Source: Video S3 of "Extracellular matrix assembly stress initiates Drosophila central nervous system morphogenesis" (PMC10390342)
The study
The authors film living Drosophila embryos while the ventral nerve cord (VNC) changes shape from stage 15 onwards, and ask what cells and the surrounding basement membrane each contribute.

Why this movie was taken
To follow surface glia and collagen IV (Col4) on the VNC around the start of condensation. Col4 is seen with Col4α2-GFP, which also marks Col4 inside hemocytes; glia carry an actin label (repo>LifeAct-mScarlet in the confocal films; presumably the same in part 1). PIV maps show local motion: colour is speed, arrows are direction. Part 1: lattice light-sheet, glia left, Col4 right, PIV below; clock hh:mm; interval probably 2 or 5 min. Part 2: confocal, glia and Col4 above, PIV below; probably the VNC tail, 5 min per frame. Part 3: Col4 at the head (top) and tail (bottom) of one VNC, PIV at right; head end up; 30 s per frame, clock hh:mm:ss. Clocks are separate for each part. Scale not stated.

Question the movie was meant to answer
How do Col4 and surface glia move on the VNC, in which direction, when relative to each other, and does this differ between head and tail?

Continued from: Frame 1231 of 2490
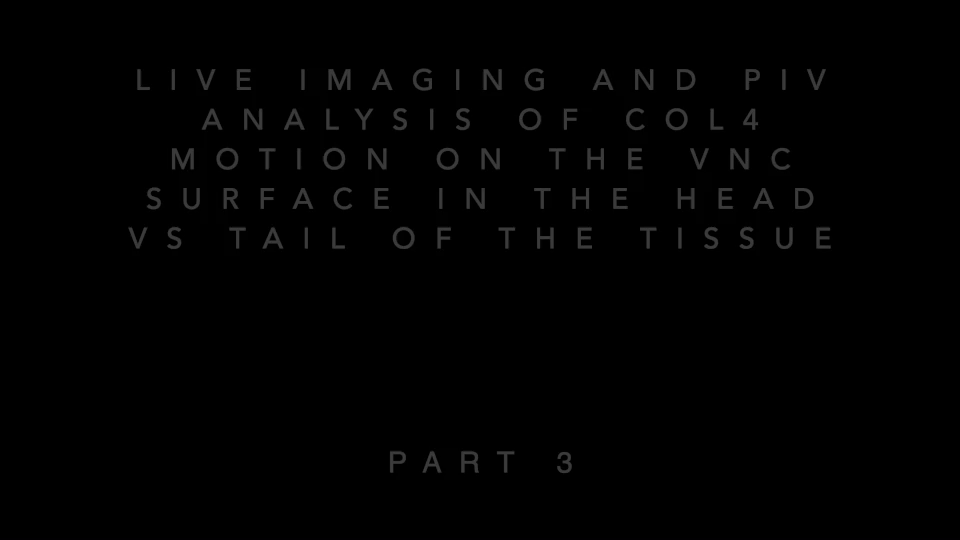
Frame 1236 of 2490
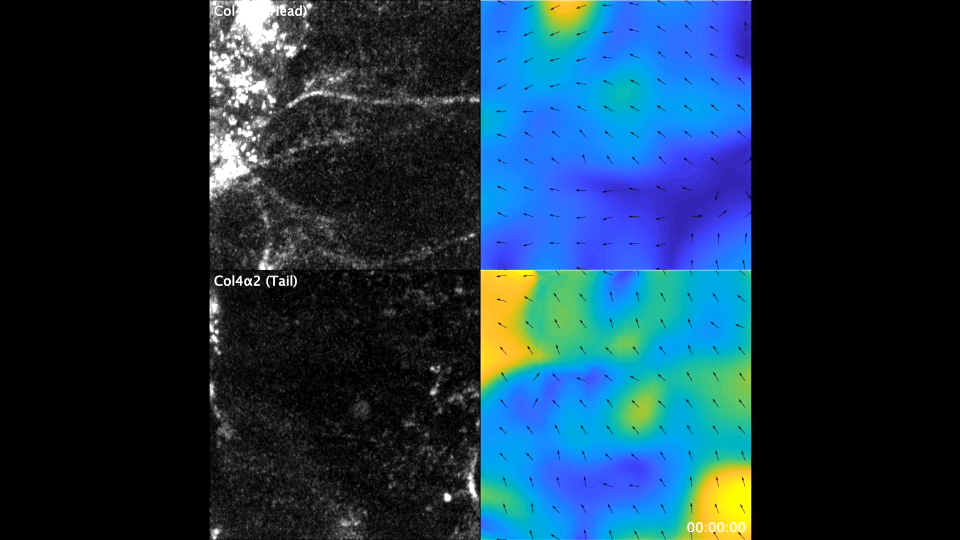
At the start of this recording, collagen IV is distributed very differently at the two ends of the cord. At the head, thin strands run sideways from a dense mass of bright puncta, probably clustered hemocytes loaded with collagen IV; the strands may be matrix laid along segmental grooves or nerves. The tail has mostly dim, diffuse signal and scattered puncta near its edges, so it probably still lacks the dense sheet seen late in part 2.

Tail motion is generally faster and has a clear headward component, whereas the head moves slowly, mostly sideways toward the punctate mass, with a nearly still region. If both maps share a speed scale, this fits tail-led shortening and gives no sign of the ends converging. However, both ends share a sideways drift that whole-embryo movement could cause, and the fastest tail patches lie at the field's corners, where tracking is least reliable. One time point cannot establish a sustained difference.

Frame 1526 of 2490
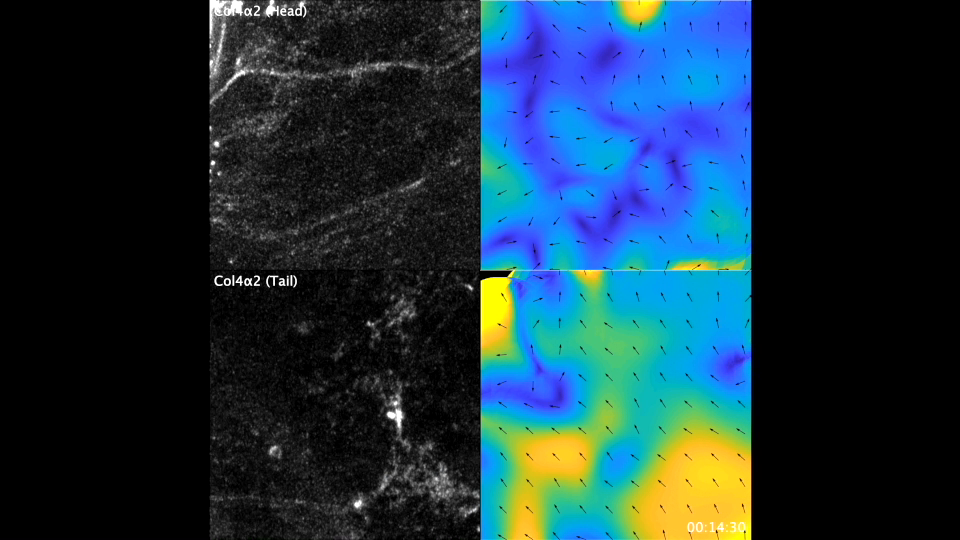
Collagen IV at the tail makes the larger headward advance, although the head matrix is not still. Over 14.5 min the persistent sideways strand at the head shifts headward, while bright tail landmarks move roughly two to three times as far in that direction. If both views share a scale, the cord between them is shortening. Both ends also drift sideways by similar amounts, so whole-cord or embryo movement probably adds to the motion. Head matrix never moves tailward overall, which argues against the ends converging.

The motion is episodic. Tail matrix is fast at 02:30 while much of the head is slow, both surge at 07:00, and by 14:30 the head has quietened while posterior tail regions stay fast. The shared surge could be a body movement rather than condensation.

At the head, most of the punctate mass leaves view, probably through hemocyte migration or dispersal as well as drift. At the tail, reticular collagen IV and a thin transverse strand come into view, probably carried in rather than newly deposited.

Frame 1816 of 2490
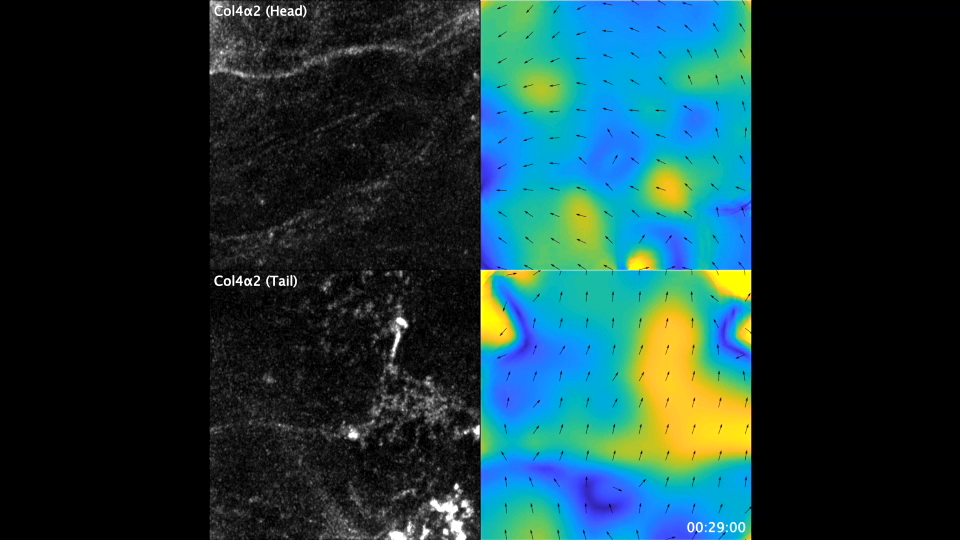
Tail-led shortening continues: collagen IV at the tail advances headward by several times the shift of the head strand. The head matrix mainly slides sideways, while the tail moves almost straight headward, so the sideways drift the ends shared earlier has largely separated. Whole-embryo drift therefore explains less of the tail's advance, although local rotation remains possible.

Tail motion comes in bursts, slow around 19:00 and 24:00 and faster at 21:30 and 26:30. At 26:30 the head is nearly still, so this burst is not a shared body movement; glial contraction is a plausible source but is not imaged here.

The tail's reticular patch and transverse strand travel together, as expected of connected matrix. A bright lengthwise element ahead of them becomes rod-like and gains distance, suggesting local stretching or a cell process extending.

A large punctate mass, almost certainly one or more collagen-loaded hemocytes, enters by 21:30, crosses beneath the patch, then withdraws posteriorly by 29:00 against the matrix's motion. Its movement probably contributes to the slow posterior flow there, and the patch looks little changed afterwards.

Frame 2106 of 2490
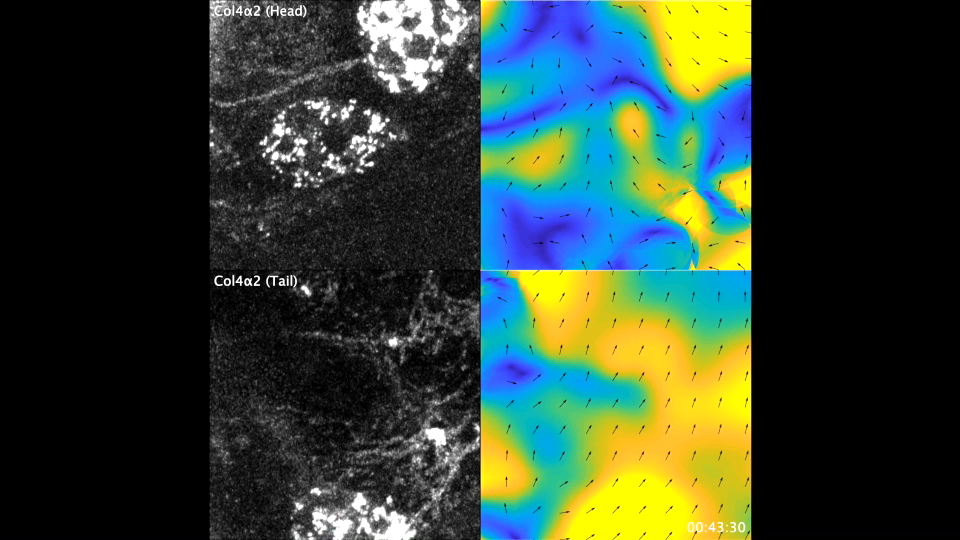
Tail-led shortening continues. A bright collagen IV node on the tail's transverse strand advances headward with some sideways drift, while the head strand stays almost still until about 38:30. Tail flow is strong from 33:30 to 38:30, eases at 41:00 and recovers by 43:30. A second node with fanning fibrils comes into view behind the first, probably on another segmental unit. Their spacing changes little after 36:00, so this stretch travels largely as connected matrix, and the shortening is probably taken up farther forward.

Large puncta-filled hemocytes reach the head from 38:30 and shift around the tail's posterior edge. There, fibrils become clear as a cell mass moves off, but whether they were laid down or merely uncovered is unclear.

From about 39:00 the head strand slips tailward by roughly a twentieth of the view and looks straighter, a small inward movement beside the tail's far larger headward one. It begins as hemocytes arrive, so contact with them could explain it, as could rolling or a late inward pull. Hemocytes now dominate much of the fast head flow, making it a poor measure of matrix motion.

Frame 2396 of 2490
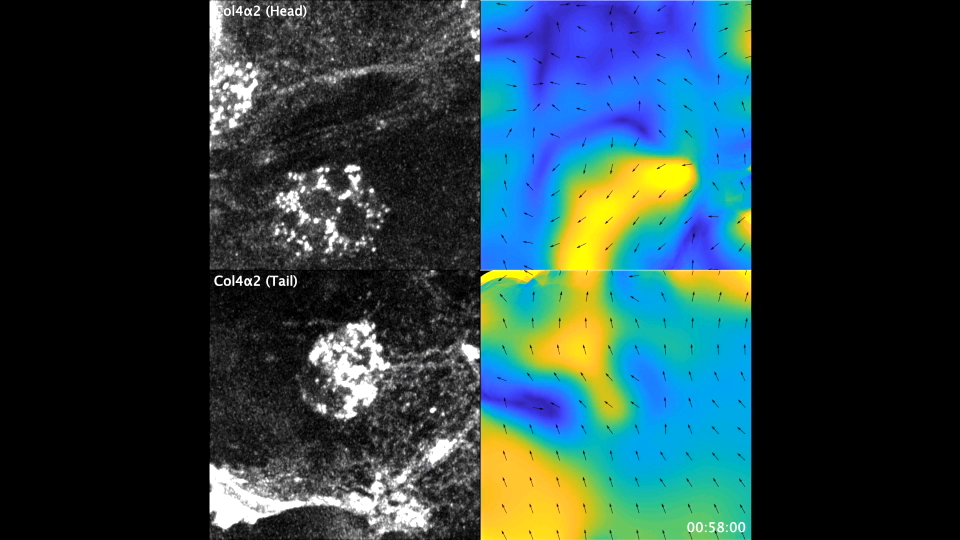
Tail-led shortening continues, and the tail's collagen IV still moves as connected matrix. The second node advances headward by about a third of the tail view, slowing slightly towards the end. Its spacing from the first node hardly changes until the first leaves view after 53:00, so little shortening occurs between them. The head strand lies slightly more crosswise but barely shifts, giving no support for sustained inward pull there. The strong tail flow at 53:00 brings no matching jump in the node's headward advance, so it was probably brief or partly sideways.

Hemocytes move independently. One enters the tail, moves headward, then retreats by 53:00 while the matrix advances; at 58:00 this cell or another lies against the second node's fibrils. A head hemocyte moves tailward, producing much of the local fast flow. The fibrils persist after these visits, and the matrix behind them becomes more granular, through deposition or matrix entering view. An intensely collagen IV-positive layer appears posteriorly, perhaps a tissue boundary near the cord tip.

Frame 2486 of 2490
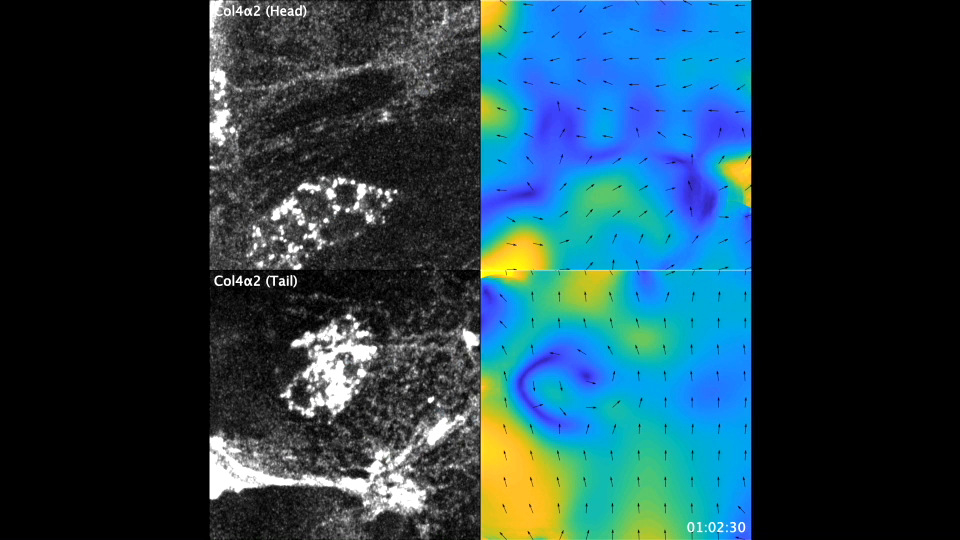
Tail-led shortening continues but slows: the second collagen IV node advances about half as far per minute as in the previous interval, while the head strand stays almost still. The bright posterior layer gains on the node, moving headward nearly twice as far and straightening, which fits faster flow at that corner. Some shortening may therefore occur behind the node, if this layer is cord surface rather than neighbouring tissue.

Hemocytes still follow their own paths. The tail cell stays against the node's fibrils and turns ragged; from 61:00 a patch of tailward and sideways flow beside it, ringed by near-zero speed, marks cell motion opposing the matrix. The fibrils persist, without evidence of new deposition. The head hemocyte spreads obliquely, and its fast flow fades after 60:00, confirming that it said little about head matrix.

Overall, collagen IV shortening is tail-led and largely in step with glia where both were imaged, except in the middle of the cord early in part 1. Glial pulling remains plausible, as does tension arising in the matrix as it assembles, but neither is tested here.

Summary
The nerve cord shortens mainly because its tail is drawn toward the head, with surface glia and the overlying collagen IV moving largely together. In part 1, fast motion spreads forward from the tail in both layers between 00:50 and 02:20, then fades by 04:00. In the middle of the cord, glia move headward before collagen IV visibly does. Segmental units crowd and bulge, then flatten. Glial flow turns headward again by 07:20; a companion recording (Video S1), apparently of the same cord, runs to 08:15 and shows the tip still retracting, which supports a second, slower phase.

In part 2, collagen IV at the tail changes from a midline strand and hemocyte puncta to sideways fibrils (45–70 min) and a dense sheet (120–145 min), while glial actin strengthens. Both layers are fastest at about 40–85 min. In part 3, tail collagen IV advances headward in bursts over 62.5 min. Head matrix first shifts headward about a third as far as the tail, then barely moves, then slips slightly tailward.

Earlier work implicates both in condensation: glial and neuronal contraction (PMC9905486), and hemocyte-delivered collagen IV (PMC5714436). Glia pulling on an attached matrix, or tension in the assembling matrix itself, could fit these motions; no perturbation here tests either.

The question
Partly answered. Direction and the head–tail difference are fairly clear: both layers move mainly headward at the tail (part 1, frames 241–526; part 2, frames 806–1106), and tail collagen IV advances much farther than head collagen IV (part 3, frames 1236–2486). The tail's matrix covers about 2% of its view per minute from 14 to 58 min, slowing to about 1% by the end. The head strand's tailward slip, from about 39:00, is only about a twentieth of the view by 43:30.

Relative timing is only partly resolved. In part 1 the layers rise together in the tail; in mid-cord glia move first, but collagen IV is dim there. In part 2 the flow maps show collagen IV faster from about 30 to 115 min, yet tracked features of both layers advance at nearly the same rate, glia slightly faster after about 80 min. Part 3 lacks glia. Unstated speed scales, cord rolling or drift, and few samples limit comparison.

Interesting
1. Hemocytes move against the matrix. In part 3, a hemocyte withdraws tailward by 29:00, and from 61:00 another cell creates opposing flow ringed by near-zero speed. They probably crawl over the matrix rather than being carried by it. I am fairly confident of the independent motion, not of any deposition. Test: label hemocytes separately and photoconvert collagen IV.

2. Two collagen IV nodes keep their spacing to within about a tenth from 36:00 until the first leaves view after 53:00. Shortening may be concentrated elsewhere, with stiff stretches transmitting force. Moderate confidence, from one cord. Test: map strain along the whole cord, then cut a strand by laser and measure recoil.

3. In part 2 the fastest tail motion coincides with fibrils spreading across the surface, and motion slows as the sheet fills in. Assembling matrix might pull on the cord and then stiffen, or both may simply follow developmental time. Low confidence. Test: block hemocyte delivery or collagen IV assembly, and separately inhibit glial myosin, and track landmarks independent of either label.

